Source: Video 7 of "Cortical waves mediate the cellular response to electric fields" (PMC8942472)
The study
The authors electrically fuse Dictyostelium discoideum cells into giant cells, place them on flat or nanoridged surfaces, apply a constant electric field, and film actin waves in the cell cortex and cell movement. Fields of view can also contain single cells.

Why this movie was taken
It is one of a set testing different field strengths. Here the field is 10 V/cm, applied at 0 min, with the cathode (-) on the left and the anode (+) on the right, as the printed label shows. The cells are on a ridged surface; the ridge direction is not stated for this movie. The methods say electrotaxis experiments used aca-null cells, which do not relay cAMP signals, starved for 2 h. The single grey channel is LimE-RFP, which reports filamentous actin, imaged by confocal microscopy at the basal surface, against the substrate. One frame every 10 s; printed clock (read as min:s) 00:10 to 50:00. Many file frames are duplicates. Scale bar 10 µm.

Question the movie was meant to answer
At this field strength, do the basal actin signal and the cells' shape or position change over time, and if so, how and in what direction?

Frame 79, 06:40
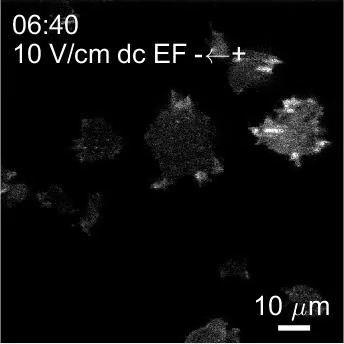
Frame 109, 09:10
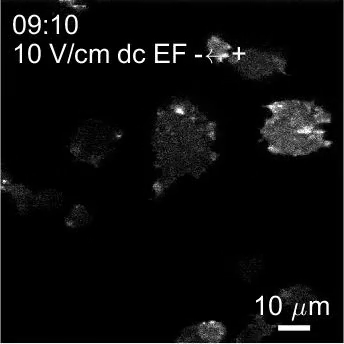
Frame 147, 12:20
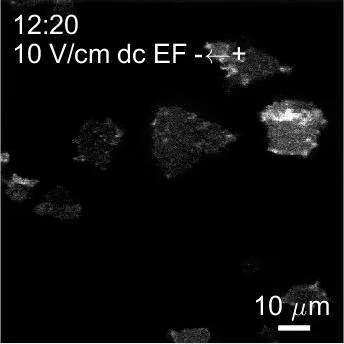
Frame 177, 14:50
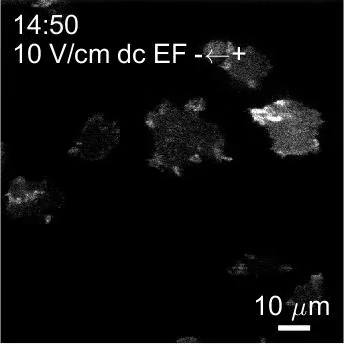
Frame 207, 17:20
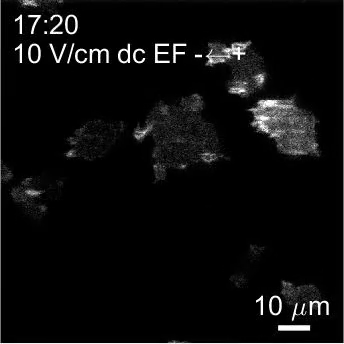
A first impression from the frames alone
The cortex that ignites first quenches last: one burst lives longer at the cathode end than at the anode end. Seen: LimE-RFP flares at the cathode-side corner by 10:10. Activity then spans the base as a band by about 12:20. The band dies from the anode half inward (13:00-14:20), while the cathode corner still fires at 15:50. Established: in a simple excitable medium with a uniform delayed inhibitor, the site lit first should go dark first. Inference: burst lifetime, rather than ignition site or travel direction, may be what differs along the field axis. The recruitment itself ran largely anodeward, so a measure of wave direction alone would miss this. Caveats: separate anode patches joined the band, and the burst at 28:10-31:20 did the opposite, with the cathode end darkening first. This is therefore one clear event, not a rule.

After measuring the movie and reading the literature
One actin flare lingers at an advancing corner
In one event in one giant amoeba, an actin flare that appeared at a corner facing the negative electrode spread across the cell and faded last at that corner, but most of the late glow was re-lit, later-recruited or newly spread membrane at an advancing edge rather than one long-lived burst, and the other giant measured in the same field showed no clear side difference.

The test that would decide this, actin dwell time measured in the frame of the moving edge with the field off, on and reversed across many giants, was not run and cannot be fully run on this movie. What follows rests on one event in one cell.

The first reader saw an actin flare in the brightest giant that began at its cathode corner, filled an upper band, and died from the anode side while the corner kept firing. That sequence is there. With duplicate frames removed, the corner is bright by about 10:10, the band spans the cell at 11:50-12:50, and off times run in order from 12.3 min near the anode edge to 16.6 min at the corner.

The interpretation, one burst living longer at its first-lit end, is not supported point by point. The most cathodal columns light at 13.2-14.2 min, after the band has formed, and the anode edge lit on its own at about 11 min. Of 196 corner pixels lit at 10:10, 103 went dark and re-lit (median gap 2.5 min), 62 stayed on and 31 did not return. Of 394 pixels lit there at 15:50, 15% had been on throughout and 36% were outside the earlier footprint. The corner had advanced about 4.6 µm while the opposite edge retracted. The reader's refutation test, re-ignition after a dark gap, is largely met locally. Against my reading, the corner as a whole never went dark, half the first pixels stayed on at the most lenient threshold, and fixed pixels understate persistence in a moving cell. Renewed firing at an advancing edge is therefore my inference, about 65% likely.

Could lifetime still vary along the field? This giant's actin dwelt longer on its cathode half (1.40, CI 1.15-1.75), clearly only in the first 25 min. The other giant shows no clear excess (1.03, CI 0.89-1.21): 1 of 2. Video 9 shows the bias toward the current cathode before and after reversal (1.19, 1.34), which favours the field, but also 1.47 in a window mostly before the field, which does not. Video 6 gives 1.13, falling to 1.00 at a higher threshold. The burst at 28-31 min runs the other way. The field is not shown to be the cause.

The paper plots wave area and number by position, and duration overall, and proposes a front-back threshold gradient; duration by position was not found in the figures opened. The nearest outside parallel is cAMP in giant Dictyostelium, rising first at the front and clearing first at the rear (PMC12824319). I rate this an ordinary polarised-edge event of low interest.

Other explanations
(1) True position-dependent burst lifetime set by a field-induced gradient (about 15%). For: pooled dwell in the bright giant is longer on the cathode half (2.57 vs 1.84 min, ratio 1.40, CI 1.15-1.75; at threshold 1.8, 1.30, CI 1.04-1.64). Video 9 stays above 1 for the current cathode side on both sides of the reversal: cathode left 1.19 (CI 1.03-1.45), cathode right 1.34 (CI 1.03-1.64). Video 6 cathode left 1.13 (CI 1.02-1.28). Against: in the bright giant the excess is clear only in the first 25 min (1.67, CI 1.37-2.21; then 1.13, CI 0.79-1.53). The dim giant has no clear excess (1.03, CI 0.89-1.21; 1.08, CI 0.93-1.28 at 1.8). Video 9 gives 1.47 (CI 1.22-1.67) in the mostly pre-field window. Video 6 falls to 1.00 (CI 0.92-1.13) at threshold 1.8, and after reversal is 1.12 (CI 0.89-1.34) (all).
(2) Spontaneous front persistence unrelated to the field (about 16% as sole cause; it overlaps with the best explanation). For: the dim giant, the pre-field asymmetry in Video 9, and the burst at 28-31 min, in which the cathode end is dark by about 31 min while mid-cell stays lit to about 33. Against: the Video 9 bias is on the new cathode side after reversal.
(3) Imaging artefact such as focus, drift, bleaching or duplicated frames (about 4%). Against: duplicates removed, cell median level stable, neighbouring parts of the same base steady.

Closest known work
PMC8942472 (source, opened): same kind of cells and reporter. It reports larger, more numerous waves at the cathode-facing front, longer waves overall at 20 V/cm, and a proposed threshold gradient. Left over: duration by position, and any analysis at 10 V/cm.
PMC12824319 (opened; nearest outside paper): giant Dictyostelium in which cAMP rises from the front and clears first and faster at the rear, the same 'first on, last off at the front' form. It differs in signal (cAMP), giant-cell method and absence of an electric field. Left over: the same form in actin, which the pixel test here does not support.
PMC6413885 (title/abstract only): feedback strengths set wave morphology and kinetics in coupled excitable networks.
PMC7425996 (title/abstract only): adhesion-stimulated Scar/WAVE phosphorylation controls pseudopod lifetime rather than initiation.
PMC9092214 (title/abstract only): actin dynamics under ridges plus electric fields in neutrophil-like cells.

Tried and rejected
A first script failed on an import. A per-pixel 'new territory' flag comparing only with the preceding frame returned zero everywhere and was replaced by comparison with the 10:10 footprint. Pooled dwell by position was tested as support for the lifetime idea and not accepted as field evidence, because the dim giant shows no clear excess and Video 9 has the bias before the field. Not run: dwell in the moving-edge frame; event-by-event on/off order in other movies; Videos 8 and 3 measured. Limits: normalisation is to each cell's median; Video 9 masks touch the frame edge in 19-43% of frames and Video 6 in up to 50%; the Video 6 mask sometimes swallows a neighbour (areas 27,642 and 29,762; seen in the a check overlay). The Video 9 no-field window ran to 6.7 min although the label changes between 4:20 and 5:30, so it includes up to about two minutes of field. The 3-min block bootstrap is within single cells and says nothing about cell-to-cell variation.

